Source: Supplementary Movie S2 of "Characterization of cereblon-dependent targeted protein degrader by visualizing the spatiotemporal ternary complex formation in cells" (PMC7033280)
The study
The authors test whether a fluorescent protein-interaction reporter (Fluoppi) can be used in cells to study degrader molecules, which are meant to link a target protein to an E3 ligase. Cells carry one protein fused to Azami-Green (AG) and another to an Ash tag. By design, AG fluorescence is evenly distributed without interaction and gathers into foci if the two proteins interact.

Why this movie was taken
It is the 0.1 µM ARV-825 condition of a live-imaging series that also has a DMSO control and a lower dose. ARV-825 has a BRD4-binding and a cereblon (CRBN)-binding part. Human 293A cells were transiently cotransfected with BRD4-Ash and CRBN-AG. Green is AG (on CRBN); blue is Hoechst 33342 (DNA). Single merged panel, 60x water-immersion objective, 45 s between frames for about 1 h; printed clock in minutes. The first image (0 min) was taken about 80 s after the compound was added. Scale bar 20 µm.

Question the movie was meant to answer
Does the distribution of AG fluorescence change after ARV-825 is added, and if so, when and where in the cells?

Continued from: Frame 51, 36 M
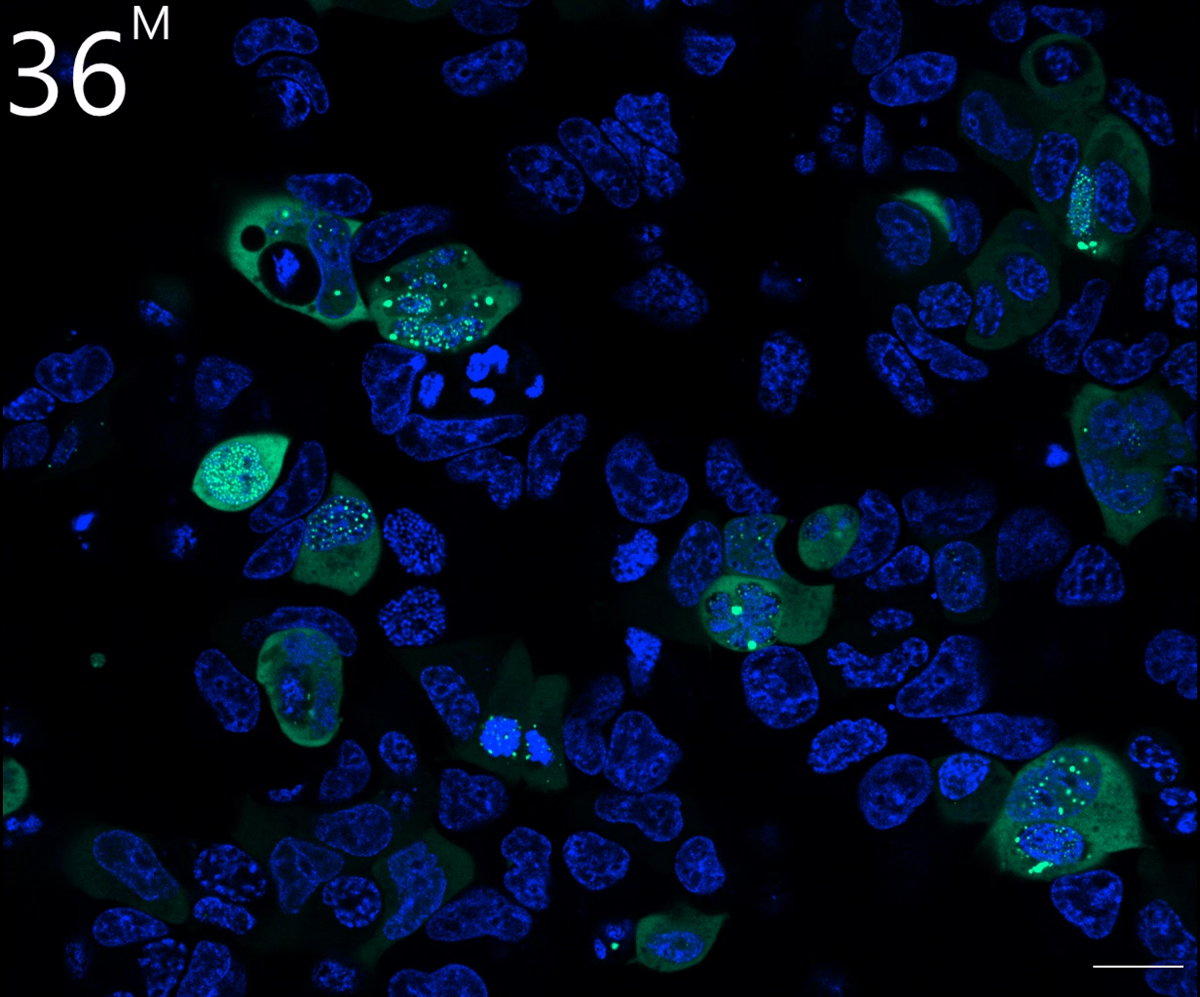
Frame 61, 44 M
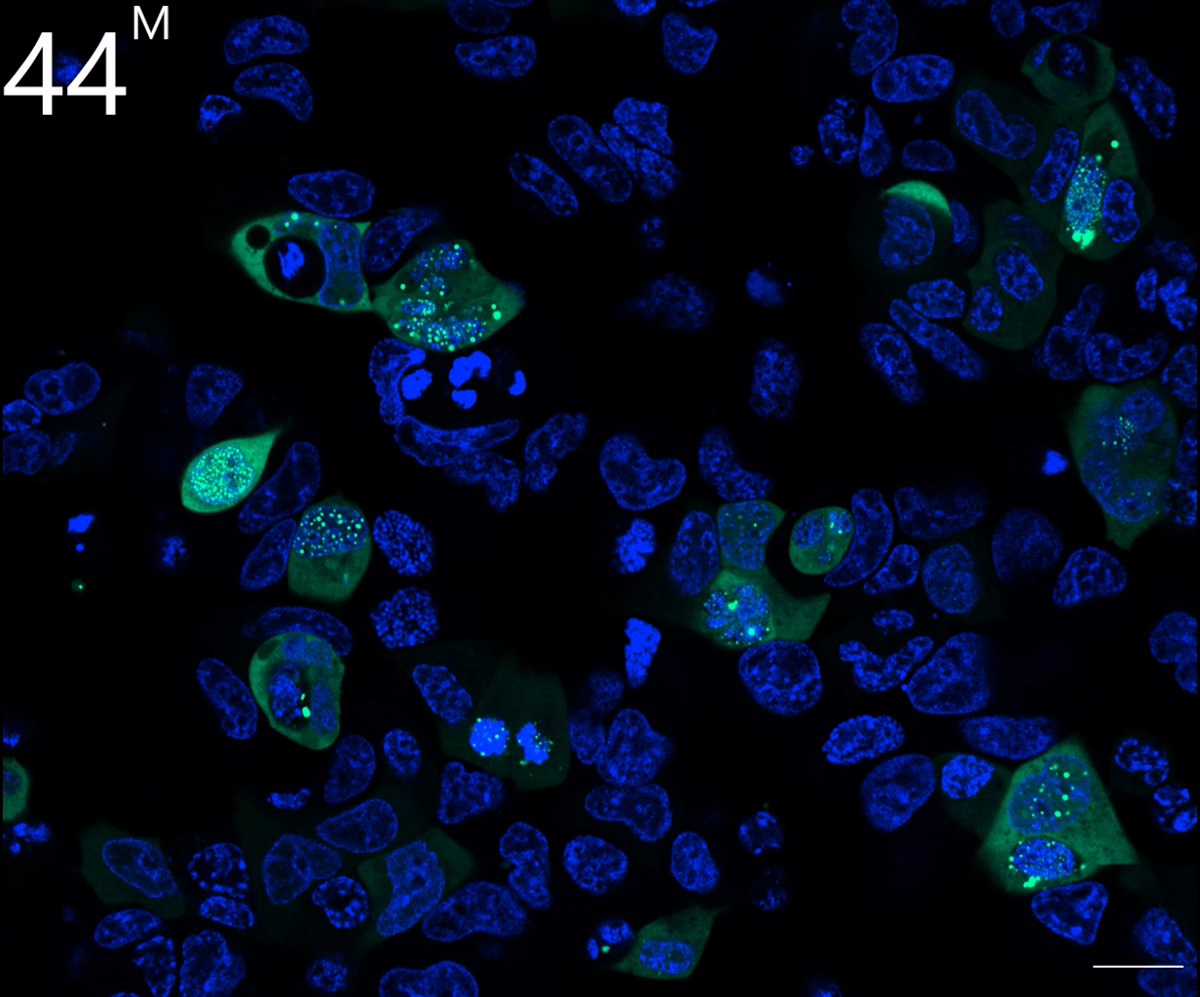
ARV-825-linked assembly spreads into finer foci in some nuclei, while a few apparent newcomers are really older foci returning to view. In the cell with the lobed nucleus, small CRBN-AG puncta multiply through the chromatin lobes, from about 11 to 19, around a central body that keeps its place. In the upper-right cell the nucleus stays packed with foci, and large round ones stand beside it. Local BRD4-Ash supply probably sets which nuclei can still add foci.

In the vacuolated cell below the spindle-shaped one, the foci beside the haloed nucleus become fully bright around 40 and persist. They were glimpsed at 32, so a shift in depth explains their brightening better than new assembly. The small rounded cell beside the central polygonal one also regains foci it showed earlier. In the right-edge cell a compact cluster becomes clear over one nuclear region, while puncta in its elongated nucleus stay sparser than in the first half hour, so one cell can gain and lose visible foci in different places.

The clefts around the condensed pair fill in rather than completing a separation, which argues against late division and suggests edge respreading. Their chromatin stays compact, with CRBN-AG foci still nearby.

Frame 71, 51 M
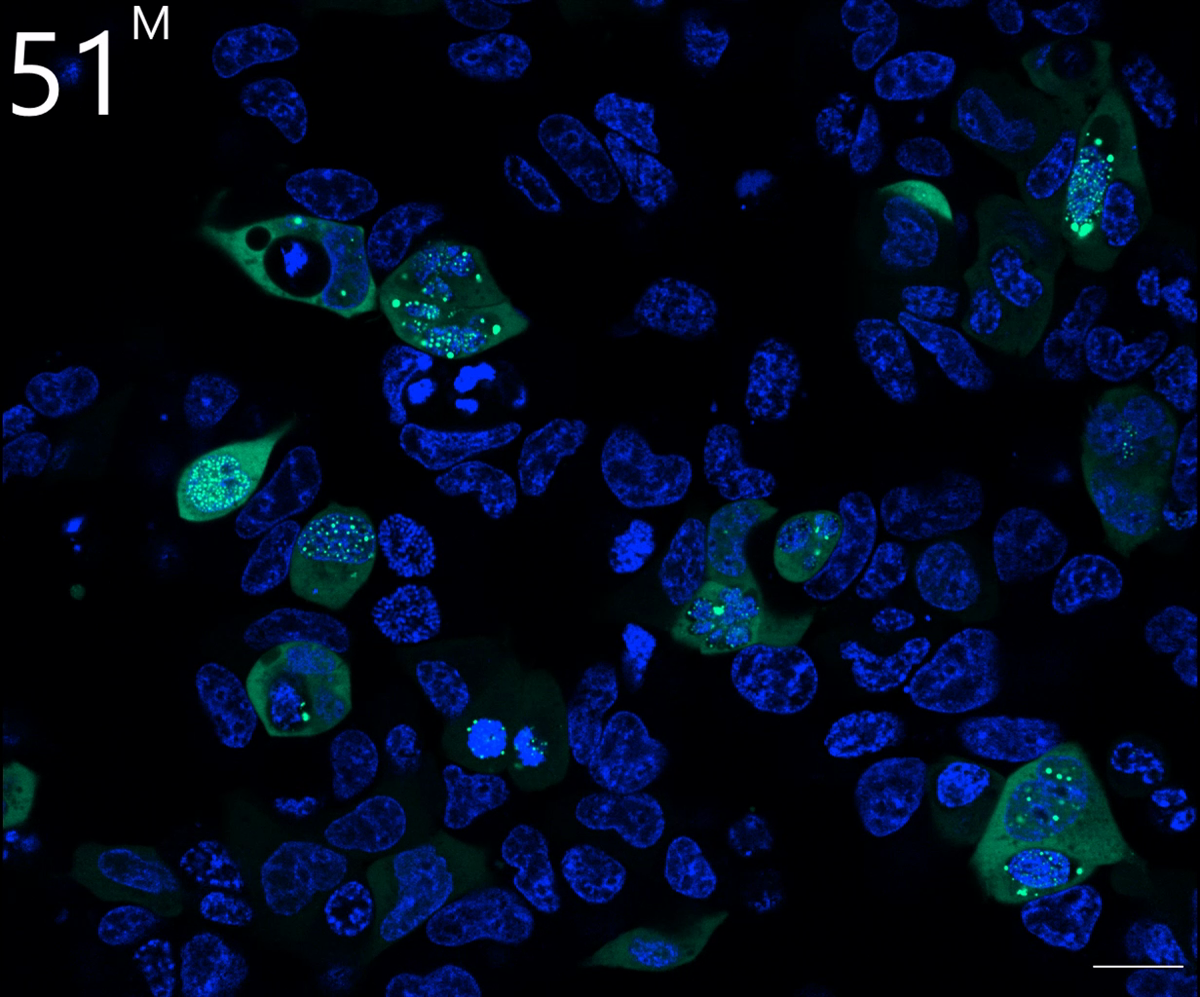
ARV-825-linked assemblies persist, but nuclei continue to diverge. In the lobed nucleus small CRBN-AG puncta rise from about 19 to 28 and the late-starting lower-right nucleus holds about 30. The central polygonal cell falls to two or three, and the larger lower-right nucleus now has only about ten, well below its early peak. Fusion reduces number, but total focal signal there also falls, so fusion alone is not enough; dissolution, partner loss or movement out of the plane could contribute. The upper vacuolated cell's large nuclear focus dims and returns between frames, which shows how strongly depth affects single foci.

In the small rounded cell beside the central polygonal one, foci become brighter and more distinct, and the lower cell of the upper cluster keeps large peripheral foci alongside its nuclear puncta. The cap-shaped cell at upper right, which had looked smooth, briefly shows a group of foci near 51, so it too responds above or below the usual plane.

In the condensed pair, foci line the rounder chromatin mass, fitting contact with its surface or exclusion from its dense interior. The vacuolated cell below the spindle-shaped one respreads into a polygon. The upper cell's vacuole holds condensed DNA and indents the nucleus, so it is probably an engulfed dying cell rather than a simple vacuole.

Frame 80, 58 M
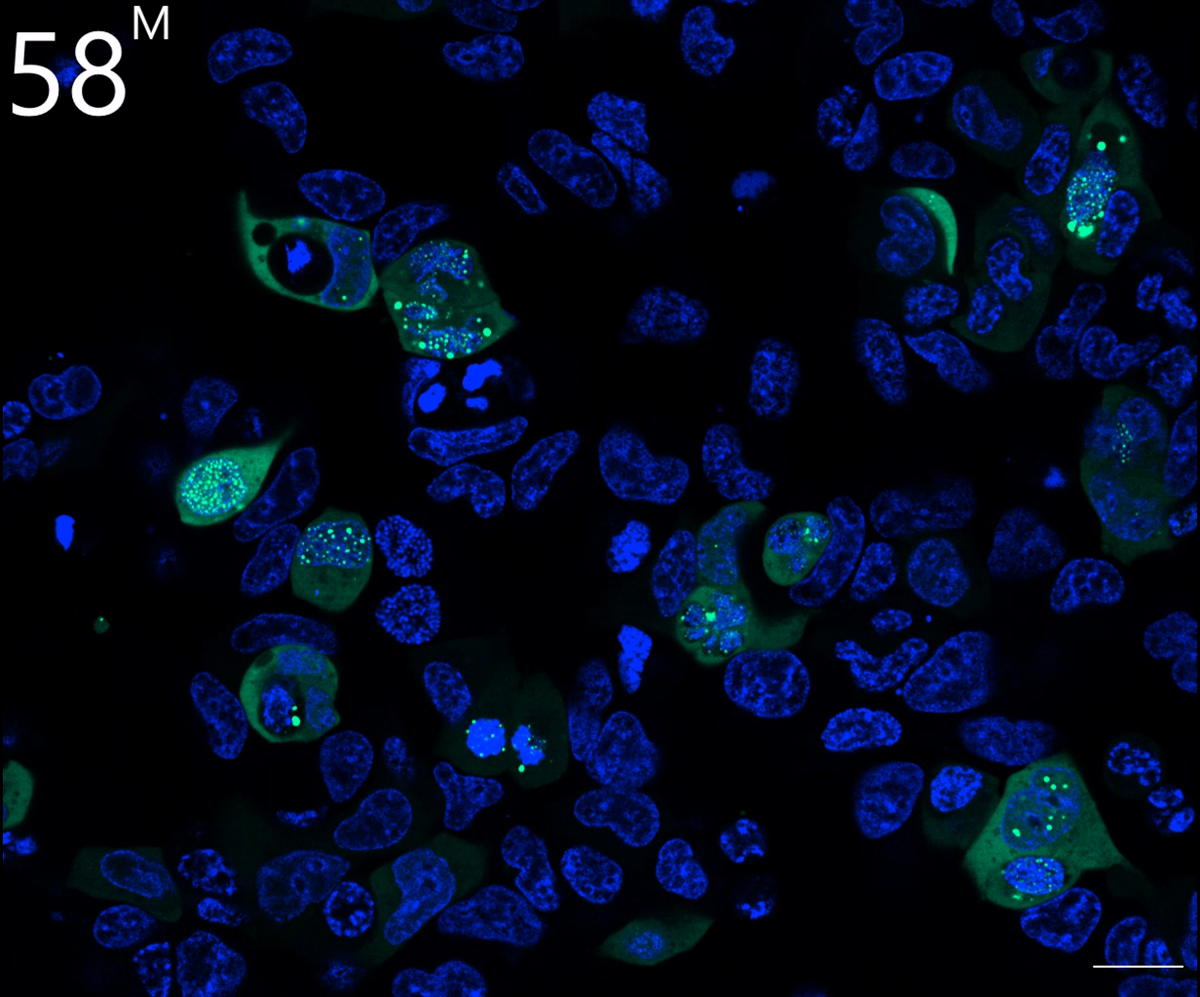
ARV-825-linked assemblies remain abundant as the hour closes, but this steady total combines persistent foci with losses in particular nuclei. The bright teardrop-shaped cell, the upper-right cell, the spindle-shaped cell and the late-starting lower-right nucleus stay packed. The central polygonal cell has only one or two left, its dim neighbour none, and the larger lower-right nucleus a few coarse ones. Loss of BRD4-Ash by degradation is an attractive explanation but a guess; foci leaving the plane would look similar. In the right-edge cell, puncta stay clustered in a small patch rather than spreading through both nuclear profiles. Diffuse CRBN-AG remains, so assembly is probably limited by BRD4-Ash or drug. In the matching DMSO movie no comparable nuclear foci appear over the hour, which supports the drug as their cause.

The condensed pair keeps its foci at and over the chromatin but still does not divide. Non-expressing neighbours also hold condensed chromatin for the whole hour, as do some DMSO cells, so stalled or dying cells are likely and the reporter is not required.

The vacuolated cell below the spindle-shaped one reverses its respreading as a notch opens in its edge. At upper right, the CRBN-AG-filled cap, still holding a few granules, thins into a crescent around a non-expressing neighbour's nucleus, probably by spreading around that cell.

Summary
ARV-825 should bridge CRBN-AG to BRD4-Ash, and the multivalent tags should crosslink many bridges into foci. At 00, CRBN-AG is mostly diffuse and cytoplasmic, with a few bright spots already present. The first foci, by 03, are few and mostly cytoplasmic or beside nuclei. Between 03 and 08 nuclear foci rise more than tenfold, and they keep increasing to about 15, when their number levels off with only a slow later rise. Nuclei start at different times: in the lower-right group one begins near 03 and its neighbour only after about 15. Foci then coarsen; in the upper vacuolated cell two touch at 17 and become one by 18 with their signal nearly conserved, so fusion is seen directly. After about 21 cells diverge. The bright round cell, the upper-right cell, the spindle-shaped cell and the late lower-right nucleus keep or gain foci, while the central polygonal cell, its dim neighbour and the larger lower-right nucleus lose most of theirs from the plane. Much cytoplasmic CRBN-AG stays diffuse, probably because BRD4-Ash or drug limits assembly. Several cells also round, bleb or respread, and others appear to be dying; none of this can be assigned to the drug here.

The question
Yes: AG distribution changes from mostly diffuse to focal. The change starts within minutes of the first image, is clear by 08, levels off from about 15 and persists to 58. Foci are mainly nuclear, with some at nuclear margins and in cytoplasm; a few dim expressing cells show few or none. The companion movies support the drug as the cause: with DMSO, nuclei show no comparable foci over the hour, and with 0.01 µM ARV-825 nuclear foci rise only from about 40, so onset is dose-dependent. These are single movies of different fields. Focus drifts, no pre-drug image exists, and faint foci can vanish by depth alone. Foci report association; this movie does not measure BRD4 degradation.

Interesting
First, some nuclei lose their foci. The dim neighbour of the central cell goes from about 17 foci at 21 to almost none by 36 while its chromatin stays sharp; the larger lower-right nucleus drops from over 20 to about six. The loss from the plane is fairly certain; its cause is a guess. Degradation of BRD4-Ash is one possibility, fusion and depth are others. Label BRD4-Ash, take fast z-stacks, and add a proteasome or neddylation inhibitor.

Second, the condensed-chromatin pair gathers foci over and around its chromatin from about 09 and keeps them without dividing. BRD4 normally stays on mitotic chromosomes and leaves them under some antimitotic drugs (PMC3342290), so complexes might be chromatin-bound or merely excluded from its dense interior. Position is fairly certain; binding and cell-cycle state are not. Non-expressing and DMSO cells also stay condensed, so neither drug nor reporter is needed. Test with phospho-histone H3 and cleaved caspase-3 staining, and a bromodomain-dead BRD4.

Third, the upper CRBN-AG cell carries a vacuole with DNA that looks more compact from 29 to 58, probably an engulfed neighbour. Similar cell-in-cell figures occur in the DMSO and low-dose movies, so this dose is not required. Engulfment is likely, but entosis and phagocytosis cannot be separated. Membrane and lysosome markers, with ROCK inhibition, would help.

